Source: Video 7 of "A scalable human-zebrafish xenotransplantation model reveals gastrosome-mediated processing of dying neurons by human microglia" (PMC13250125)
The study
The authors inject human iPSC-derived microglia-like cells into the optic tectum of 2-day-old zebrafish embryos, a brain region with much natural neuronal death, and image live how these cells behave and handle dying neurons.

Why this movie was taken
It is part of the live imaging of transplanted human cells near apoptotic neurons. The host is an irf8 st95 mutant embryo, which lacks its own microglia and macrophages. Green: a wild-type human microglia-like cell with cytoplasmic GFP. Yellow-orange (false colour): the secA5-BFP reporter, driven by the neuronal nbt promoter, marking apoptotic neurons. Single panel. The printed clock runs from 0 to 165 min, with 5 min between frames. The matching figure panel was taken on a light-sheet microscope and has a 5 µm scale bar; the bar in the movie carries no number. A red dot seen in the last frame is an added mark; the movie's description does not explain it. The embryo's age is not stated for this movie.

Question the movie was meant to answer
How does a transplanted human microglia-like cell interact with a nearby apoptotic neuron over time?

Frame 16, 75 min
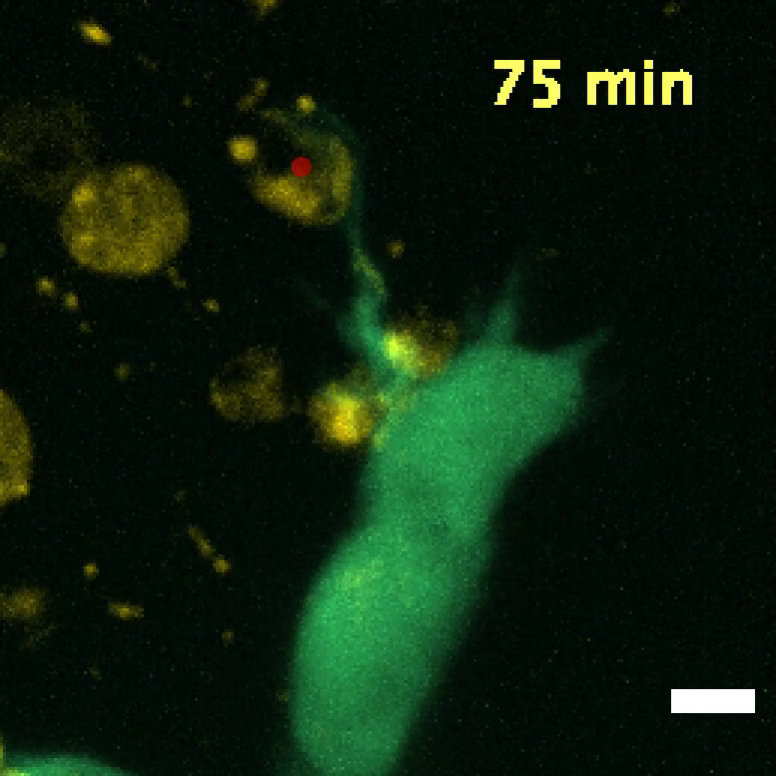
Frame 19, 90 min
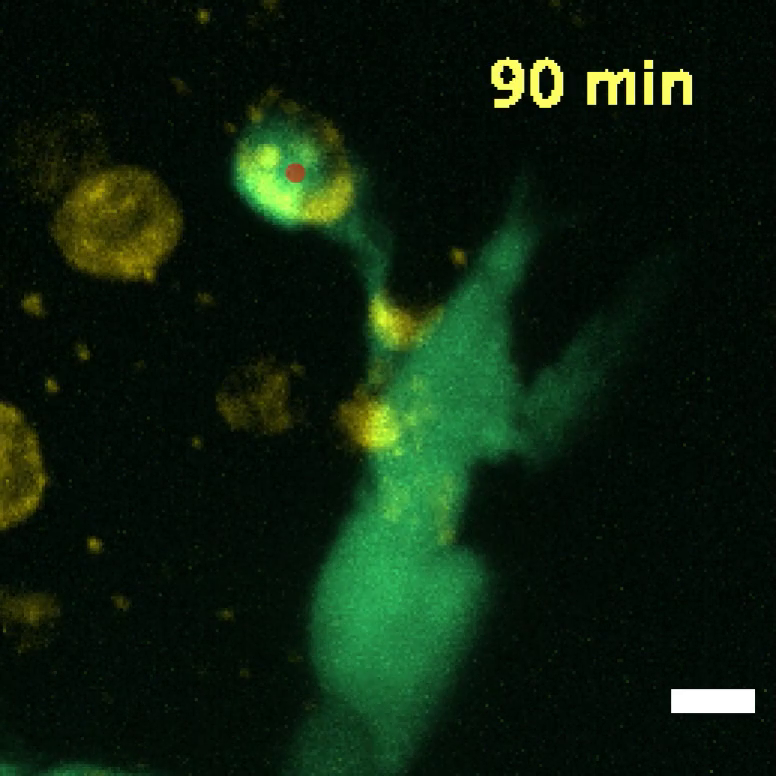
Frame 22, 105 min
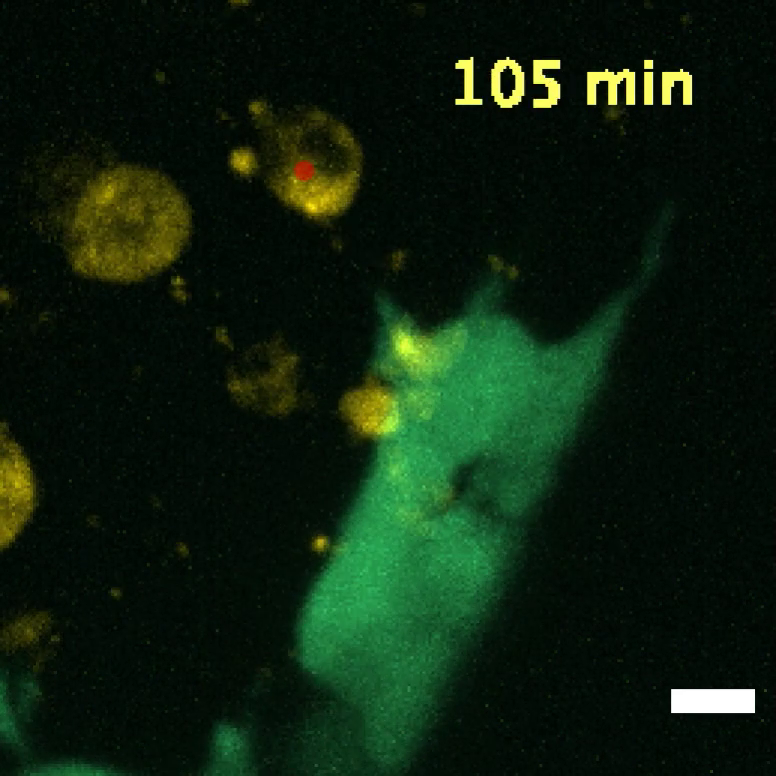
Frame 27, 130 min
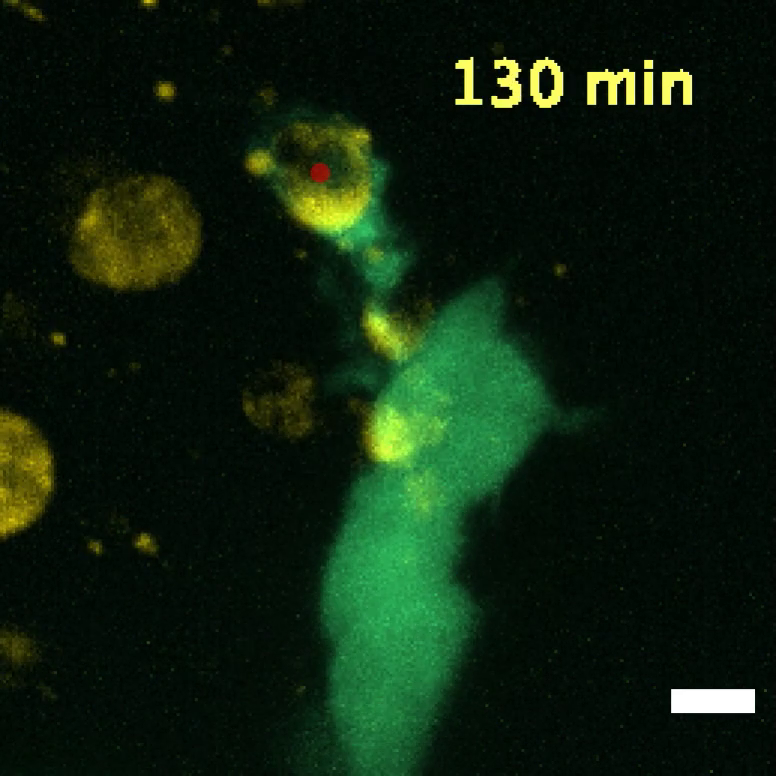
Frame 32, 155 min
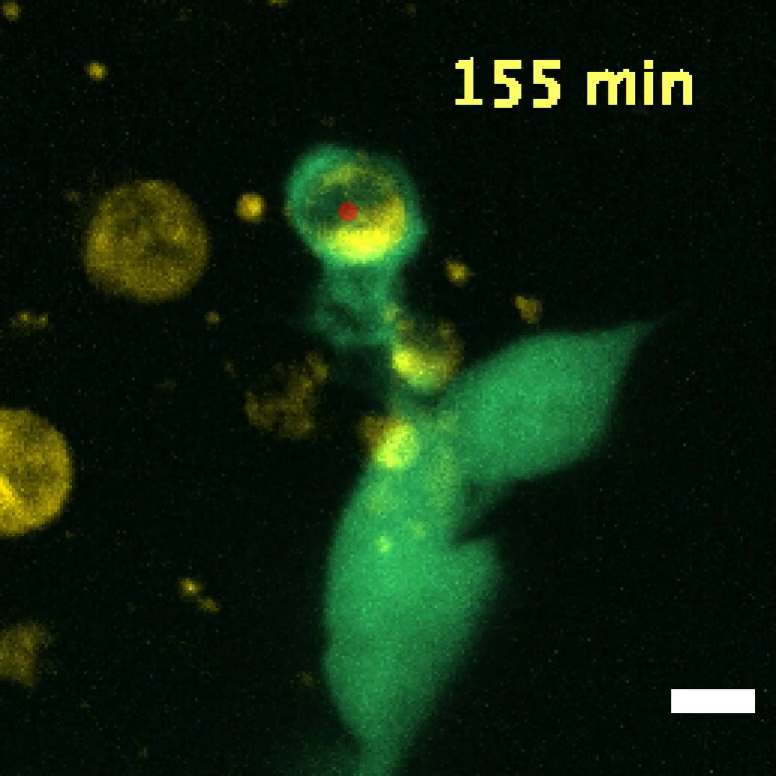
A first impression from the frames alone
The cell visits the same neuron in three bouts, with two complete releases, before it captures it. Frames show GFP on or reaching the neuron at 75-100 min, none at 105-110, contact again at 115-130, none at 135-145, then a cup at 150 and a full rim at 155. Bouts start about 35-45 min apart. Known: zebrafish microglia also abort many cups. Returning to one target until it succeeds is less expected. It suggests the cell stays biased toward that site, or that a limiting component (actin assembly, centrosome, receptor supply) is available only part of the time. Three bouts cannot establish a rhythm, and chance re-encounter from a nearby branch base is possible.

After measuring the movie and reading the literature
Cell grabs, drops and retakes one dying neuron
One human microglia-like cell in a fish brain wraps the same dying neuron and lets go twice before it captures it, a sequence the source paper itself describes and shows in a figure.

The first reader saw correctly, and the source paper already says it. In one cell and one target, a GFP-filled branch reaches a secA5-positive neuron, wraps it, leaves, wraps it again, leaves again, and then captures it: three bouts, two releases, one capture.

What could not be tested comes first. There is no volume of this movie, no reporter for actin or centrosome, and no sample of other targets, so neither the cause of failure nor a preference for this neuron can be judged.

Blue carries GFP with little leak from yellow. The covered fraction of the target is 1.00 at 85-95 min, 0.16-0.20 at 105-110, 0.98-0.82 at 125-130, 0.18-0.20 at 135-145 and 1.00 from 155 min. Two neighbouring neurons stay at 0.11-0.23. Over the neuron's bright crescent, blue in the gaps equals its value before contact. Stricter cutoffs keep three wraps; a loose one splits them into five. One measurement goes against "complete" release: just outside the rim a faint excess remains in the gaps, 5.0-6.6 against 2.9-4.5 before contact. It is far below contact values, but a thin remnant or a branch beyond the displayed depth is not excluded.

The wider reading is open. No GFP reached 18 of 18 control sites to the left, but the cell sent no branches that way, and sites along its other branch had one to three bouts. Repeated probing from one active flank explains the movie as well as memory of the target. Two intervals of 35-45 min show no rhythm.

Other movies give mixed support. In none of four is a release followed by return and capture. Video 4 shows repeated contacts with one neuron and no capture. Video 6 shows one engulfment without an abort cycle. In Video 11, a TREM2 mutant cell partly embraces a neuron, releases it and does not come back in the frames viewed. Video 9 cannot test it.

The paper states that failed attempts were often followed by re-engagement and successful engulfment, citing this movie, and Figure 2H marks aborts at 95-135 min and success from 150 min in these same frames. The nearest other paper, on zebrafish microglia, reports about 40% aborted cups and a rate-limiting centrosome. What is left is bout timing and a comparison with chance, which one cell cannot supply. The finding is real, ordinary for these phagocytes, and already reported.

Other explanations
These may act together, so the figures need not sum to 100.
1. Bias or memory for that target, about 25% as a contributor. For: 0 of 18 sites left of the target (offset -90 px or more) got GFP. Against: the cell sent no branches there; upper-right sites on its other branch had 1-3 bouts, against 5 at the target's own disc at the same cutoff (a check sites; a check target); Video 11 shows release without return.
2. Chance re-encounter from one active flank, about 40%. Fits the same data; the small dim neuron beside that flank was approached at 100 min but not taken (rim 4.3, within the range of uncontacted frames).
3. A periodically limiting component, about 10%. For: centrosome movement is rate limiting in zebrafish microglia. Against: two intervals, one cell, no reporter; cutoff 4 also gives lapses inside bouts.
4. The branch moves out of the displayed depth, about 10%. Projection or plane is not stated for this movie. The neuron stays in view and the stalk is reduced to a stub at 105 and 135 min. Without the volume it cannot be excluded; the faint rim signal keeps it open.
5. Splicing, drift, bleaching: rejected. Frames are distinct, the target was tracked, neighbours are flat, and GFP comes back, although weaker in bout 2 (disc mean 11-15) than in bouts 1 (26-55) and 3 (24-34).

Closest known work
PMC13250125 (source, opened): same cell, same frames, same claim. Left over: exact bout timing and a comparison with chance.
PMC9674339 (Möller et al. 2022, opened): zebrafish microglia start about 10 cups per hour, almost 60% close and 40% abort; aborts do not depend on the apoptotic cell or its distance; centrosome migration is rate limiting. Differs: endogenous zebrafish cells, and return to the same target is not scored in the passages read.
Mazaheri et al. 2014: aborts, as cited in PMC9674339; not found in the search, not opened.
PMC9744438 (commentary): seen in search only, not opened.

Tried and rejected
Chance null with drift-following control sites: uninformative, since left sites get no branches, sites near the target overlap it, and upper-right sites see another branch. Body distances at 85, 95 and 100 min are invalid (stalk merged with the body mask) and are not used. 'About five wraps' is withdrawn as a firm count: it holds at cutoff 4 only, and cutoffs 6-12 give three. 'GFP returns at full strength' is withdrawn for bout 2. The earlier gap distance of 160-190 px is corrected to 107-191 px. Searches for repeated return to one corpse found no closer paper.

